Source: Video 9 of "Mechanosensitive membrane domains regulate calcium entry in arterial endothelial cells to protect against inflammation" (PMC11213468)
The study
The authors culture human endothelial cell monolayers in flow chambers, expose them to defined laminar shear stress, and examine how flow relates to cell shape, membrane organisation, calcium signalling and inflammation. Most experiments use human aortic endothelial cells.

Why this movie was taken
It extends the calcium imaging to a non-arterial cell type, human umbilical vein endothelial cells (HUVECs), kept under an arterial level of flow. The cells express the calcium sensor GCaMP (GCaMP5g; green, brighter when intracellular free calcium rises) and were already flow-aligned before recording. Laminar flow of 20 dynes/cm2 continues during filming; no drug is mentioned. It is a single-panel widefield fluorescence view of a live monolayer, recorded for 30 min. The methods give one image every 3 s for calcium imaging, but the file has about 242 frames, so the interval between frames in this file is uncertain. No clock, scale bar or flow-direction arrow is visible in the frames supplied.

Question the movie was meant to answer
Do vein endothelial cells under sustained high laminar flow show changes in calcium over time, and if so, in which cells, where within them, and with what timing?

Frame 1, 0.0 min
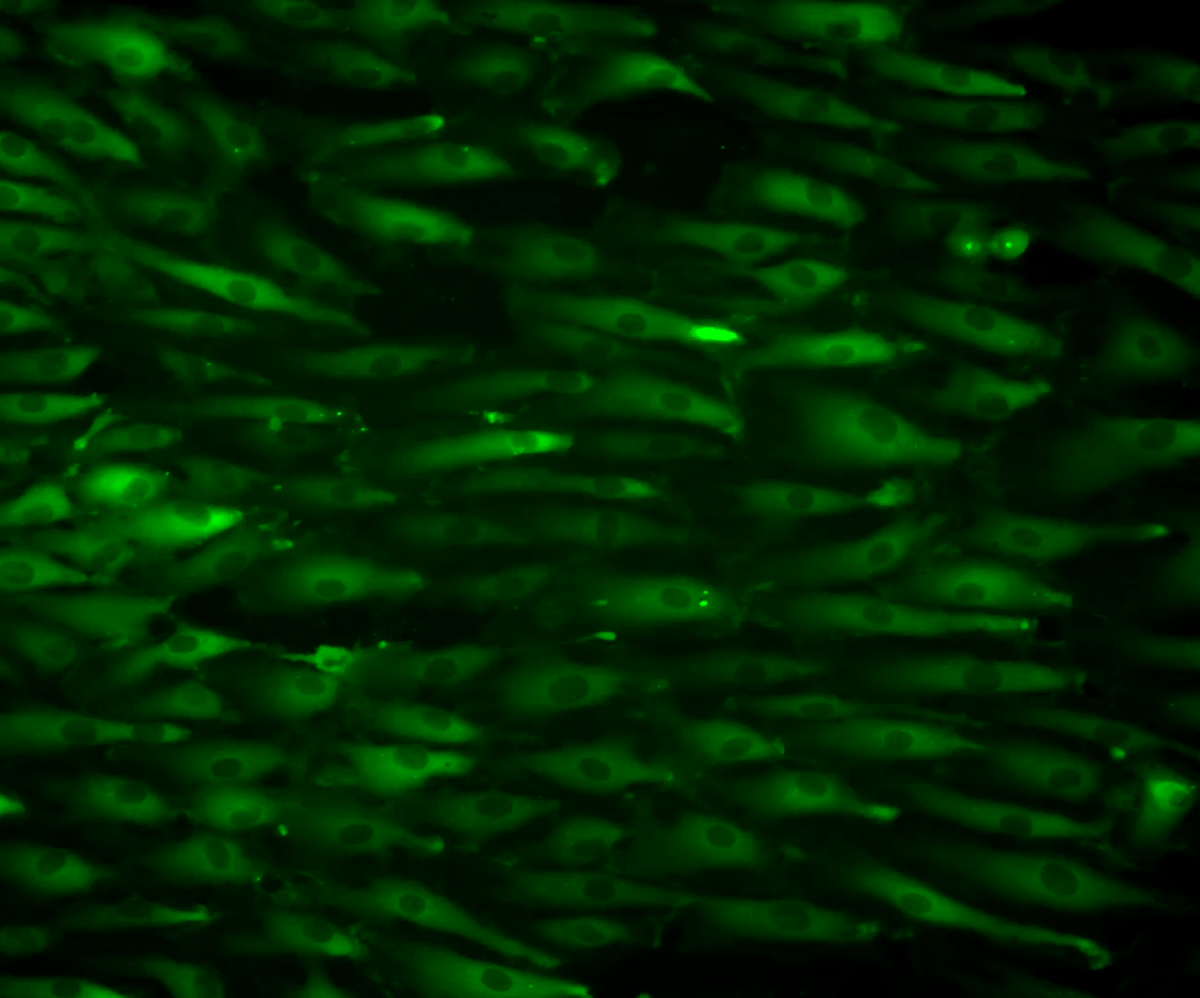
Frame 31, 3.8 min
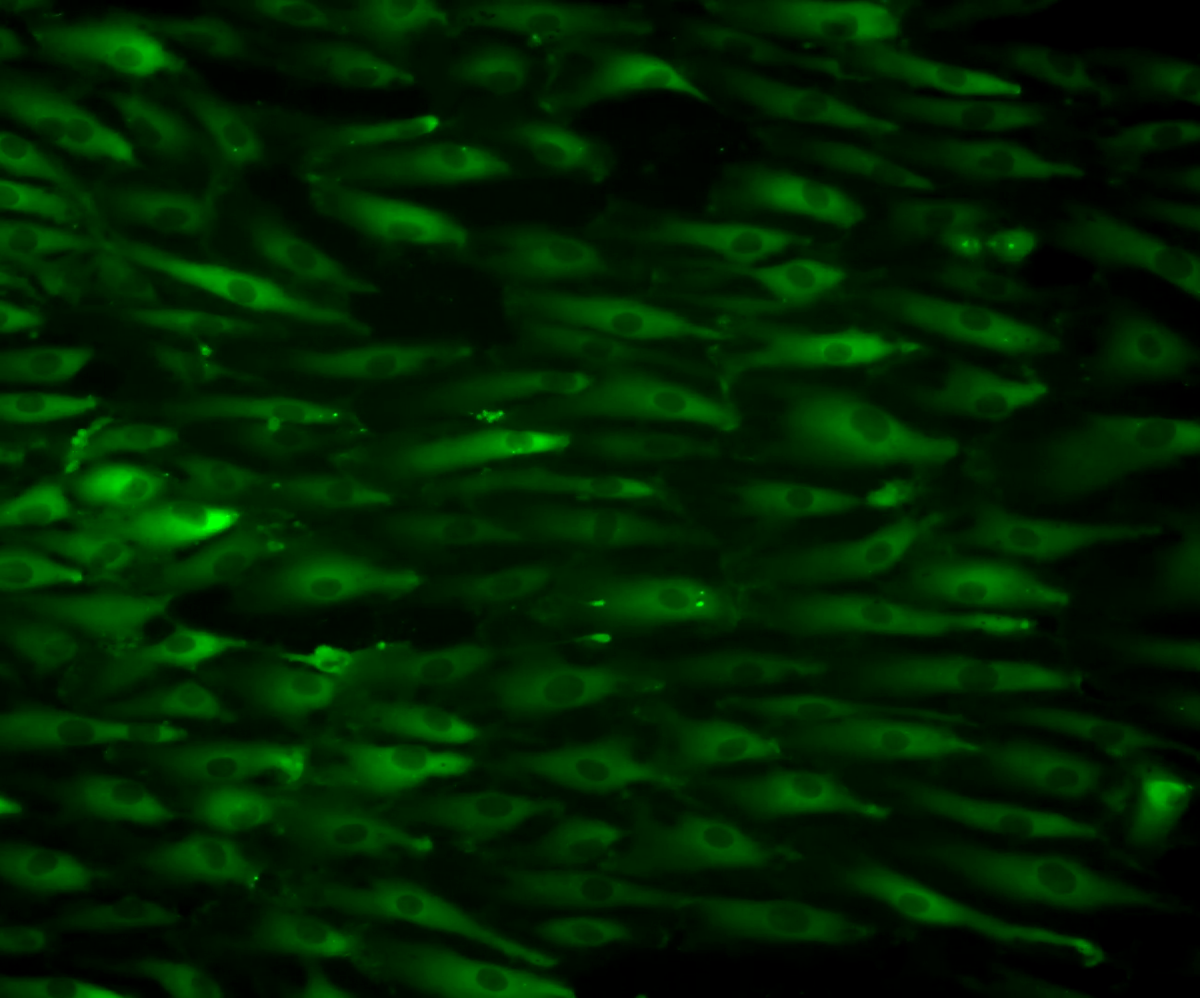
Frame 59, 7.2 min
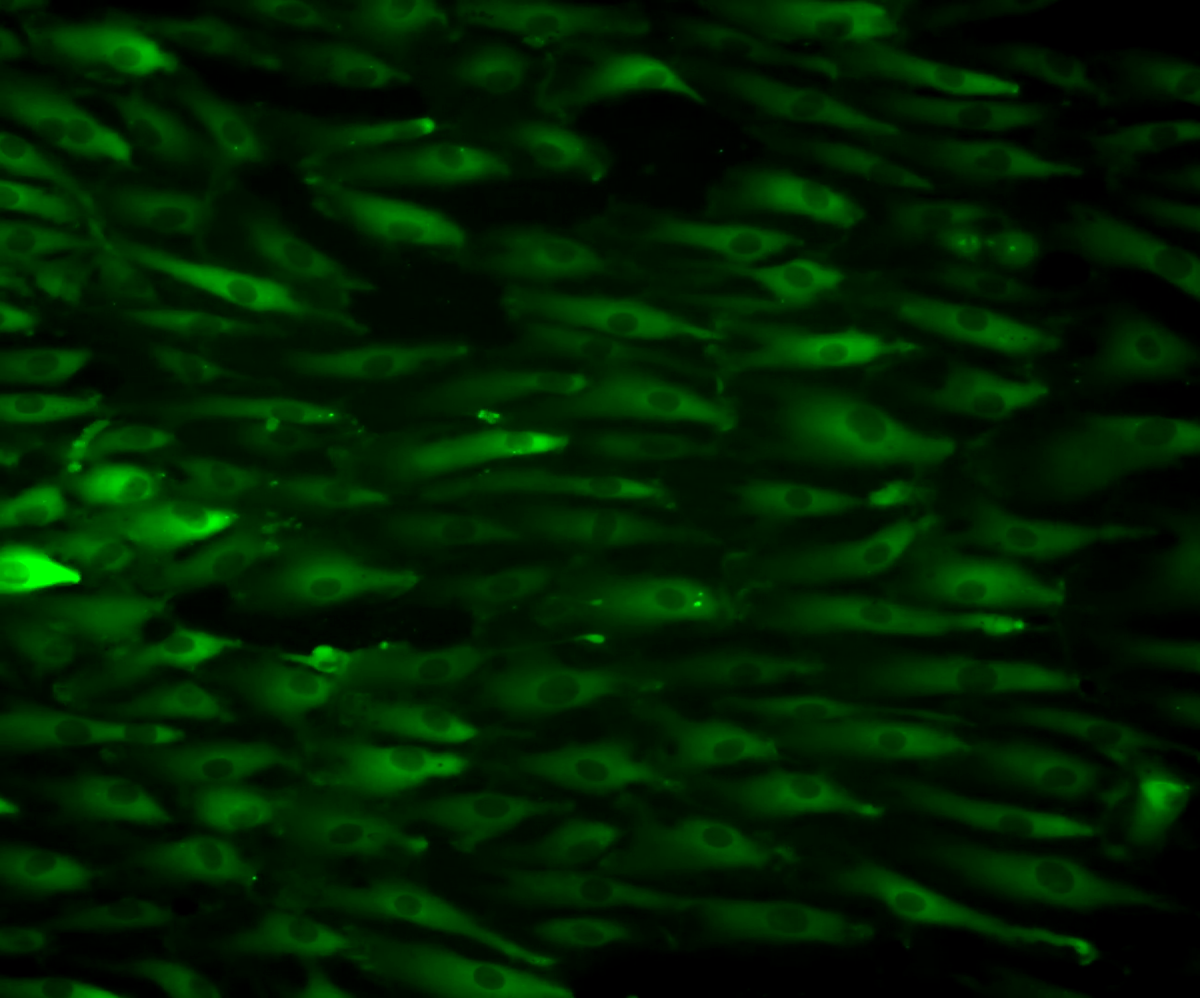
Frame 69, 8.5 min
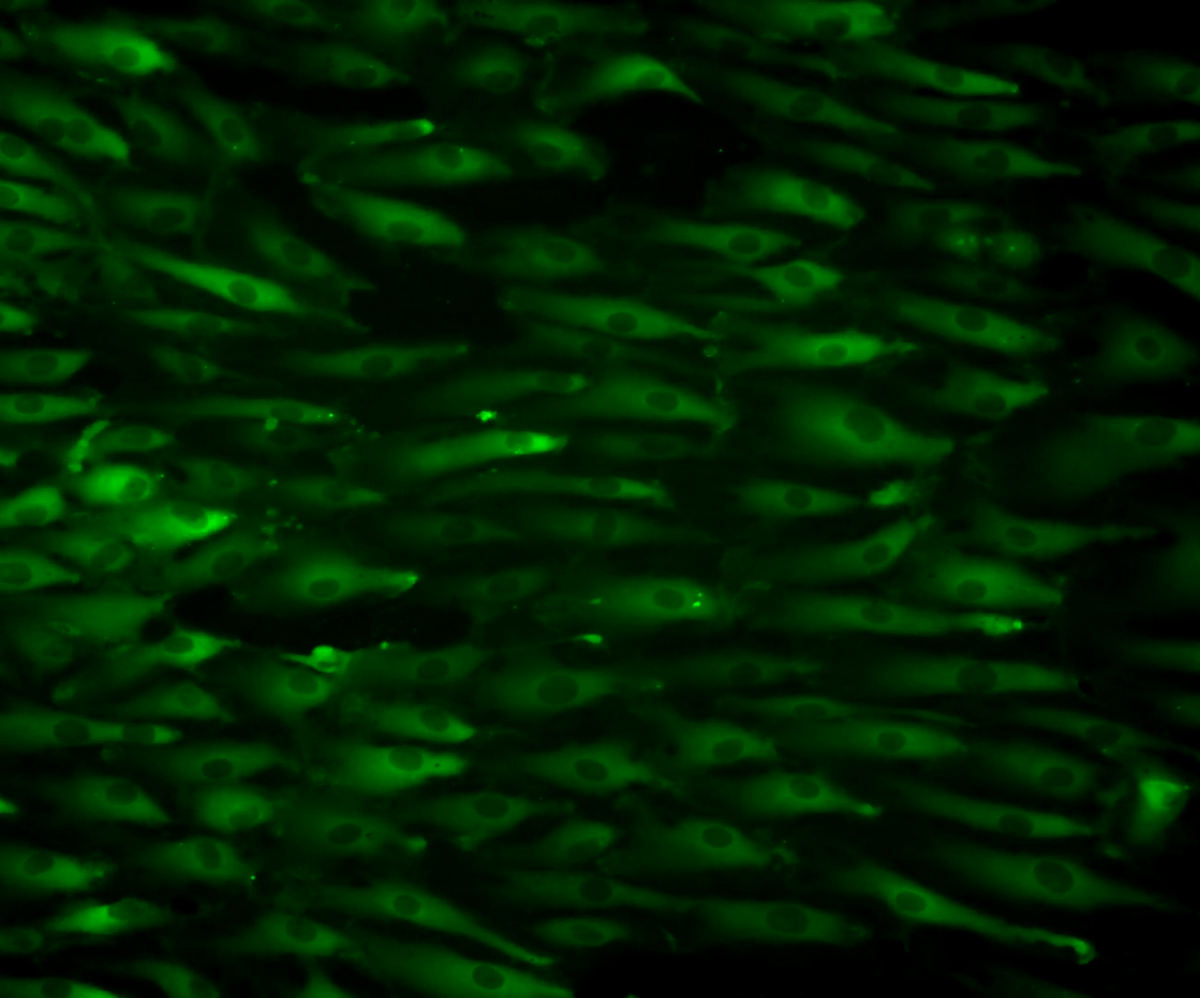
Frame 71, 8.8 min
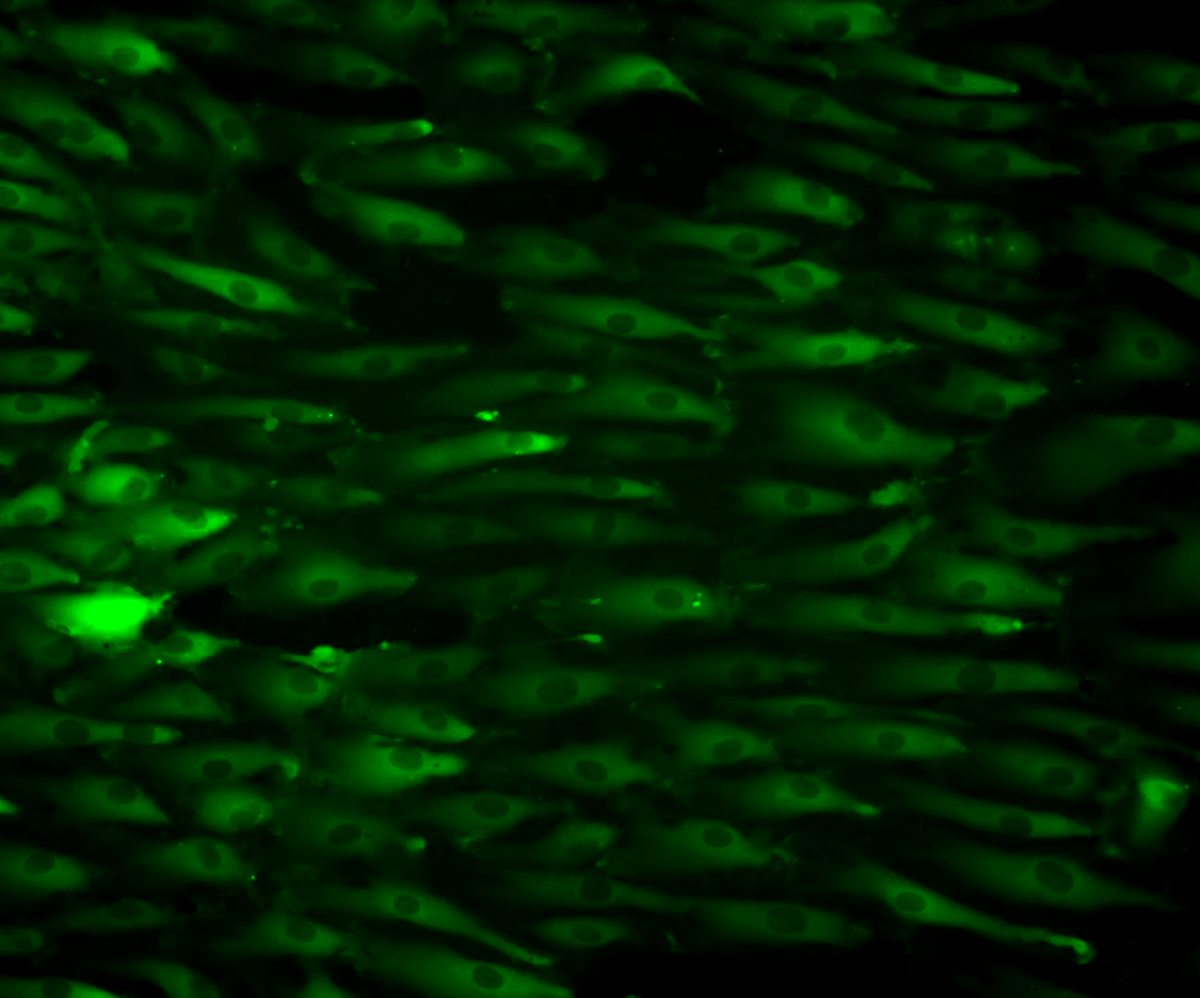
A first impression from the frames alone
Signalling ends may be the trailing ends of cells that creep the opposite way. Frames: between early and late contact sheets, several nuclei and narrow ends shift slowly away from the direction the active tips face. The shift is unequal: the elongated cell beside the upper gap stays almost in place, while the cell along the large gap and cells farther toward the tip-facing side move more. A pure stage shift would move all cells equally. The tethered bead beside the large gap moves the same way. The cells have a broad thin front and a narrow tail, like migrating cells. Established knowledge: migrating cells need calcium and myosin for rear detachment, and endothelial cells can move relative to flow. Inference: repeated tip calcium could mark a retracting rear, so 'downstream end' and 'rear end' may be confounded. I judged displacement by eye on small panels, and non-uniform stage, focus or substrate distortion remains possible.

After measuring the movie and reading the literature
Vein cells creep away from their signalling ends
In this one movie, 61 of 62 tracked vein endothelial cells crept the way opposite to the side where most calcium flashes occur, so in most of them the flashing end is also the trailing end; no link between the flashes and how fast a cell or its tip moves was detected.

What could not be tested comes first. No HUVECs here migrate with or across flow, this file has no flow arrow, there is one HUVEC movie, and nothing perturbs retraction. Cause is therefore open.

The first reader saw cells creeping away from the direction their active tips face. That is real: 61 of 62 tracked nuclei moved left by more than 3 px in 30 minutes, median 14.5 px. Neighbours differ, and a linear distortion explains almost nothing. Because the whole image shifts smoothly, stage drift was the main worry. Three specks in dark gaps changed net by no more than about 3 px, while the large-gap rim moved 30 px left. The reference is thin: other gap specks moved, and a search for fixed spots across the field gave no zero-velocity peak. The upper-gap rims hardly moved, so the creep is uneven, as the reader said.

Local calcium events lie right of the nucleus more often than left, 294 against 135 of 494. By cell the majority is smaller: 34 of 62 favour the right, 13 of 62 the left. The paper assigns HUVEC activity to the downstream end, so flow probably runs rightward and the creep is upstream. In about half of the tracked cells, the downstream and trailing ends are thus shown to be the same end.

No coupling to retraction was detected. Signal rate does not track speed (rho 0.17, p=0.18), and tip motion does not change around events when each cell is compared with itself. Pooled tips do move slightly more around events, but left-side events show this too, and it disappears with pairing. The test lacked a positive control, so a small effect remains possible.

Aortic cells give a useful contrast. Video 1 shows +0.3 px in 30 minutes over 576 blocks, where shrunken HUVECs read -4.9 px, yet events keep a similar lean (126 against 69 of 283 sites). Video 7 at 48 h shows -0.3 px in 10 minutes, but -1.5 px at 25 h and +3.2 px at 0 h. These files may have been stabilised. The single Video 10 cell stays nearly still early, then shifts. In the paper, activity vanishes without flow.

The best reading is a shared flow-set polarity, about 0.6, with retraction signalling at about 0.12. Rear calcium with caveolin in migrating endothelial cells is already known (PMC10463847). What is new is measuring creep and tip calcium together under flow. A decisive test needs several HUVEC fields, substrate fiducials, and cells moving with or across flow.

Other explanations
1. Calcium pulses mark or drive rear retraction: about 0.12. For: geometry; small pooled leftward excess. Against: no cell-paired event-locked motion, no speed-rate link, HAECs signal with little net motion, flow-stop silence. Not excluded: a weak or tonic effect; the event-triggered test had no positive control.
2. Coincidence: this field migrates left for another reason, such as gaps or seeding, independent of flow polarity: about 0.2. For: one HUVEC field, gaps present. Against: cells away from gaps also move left.
3. Stage or focus drift explains most of it: about 0.05. For: smooth shift, only three reference specks, no zero-velocity peak. Against: specks and upper-gap rims stay within a few px while the large-gap rim moves 30 px.
4. Substrate or optical distortion: about 0.03. Against: neighbours differ, linear field explains almost nothing.

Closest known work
Nearest opened: PMC10463847 (passages): migrating endothelial cells at a scratch have higher calcium at the rear and caveolin-1 and Cx43 moved to the back. Same: calcium and caveolin at the rear of moving endothelial cells. Differs: wound, no flow. It cites Isshiki et al. 2002, J Cell Sci, 'Sites of Ca2+ wave initiation move with caveolae to the trailing edge of migrating cells', the nearest idea, which I did not open. PMC8158756 (passages): review of polarised calcium in migrating cells, higher at the rear. Abstracts only: PMC3798183 (confluent cells polarise against flow), PMC4798962 and PMC13731646 (migration against flow), PMC6294260 (venous flow and upstream migration in zebrafish). Left as new: creep and tip calcium measured together in one HUVEC flow movie, and no detected coupling between them.

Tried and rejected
First automatic nucleus detector picked intercellular gaps; not used for conclusions. Velocity spectrum gave no zero-velocity peak. Most automatic gap specks were unstable; three used. Speed-rate (right rho 0.17, p=0.18; left rho 0.08, p=0.54) and event-triggered motion were null. Left-side events also show more leftward pooled motion than controls (about -0.8 versus -0.5), again gone on cell pairing, so any pooled excess is not specific to the tail. Video 10: automatic seed failed; fixed patches stay within about 2 px during roughly the first third, then two of three shift left by 12-19 px and partly return, possibly handling, crop or real motion. Checks failed in whole or part and were rerun. Flow-direction reversal, gap-free HUVEC fields and fiducials cannot be tested with these files.

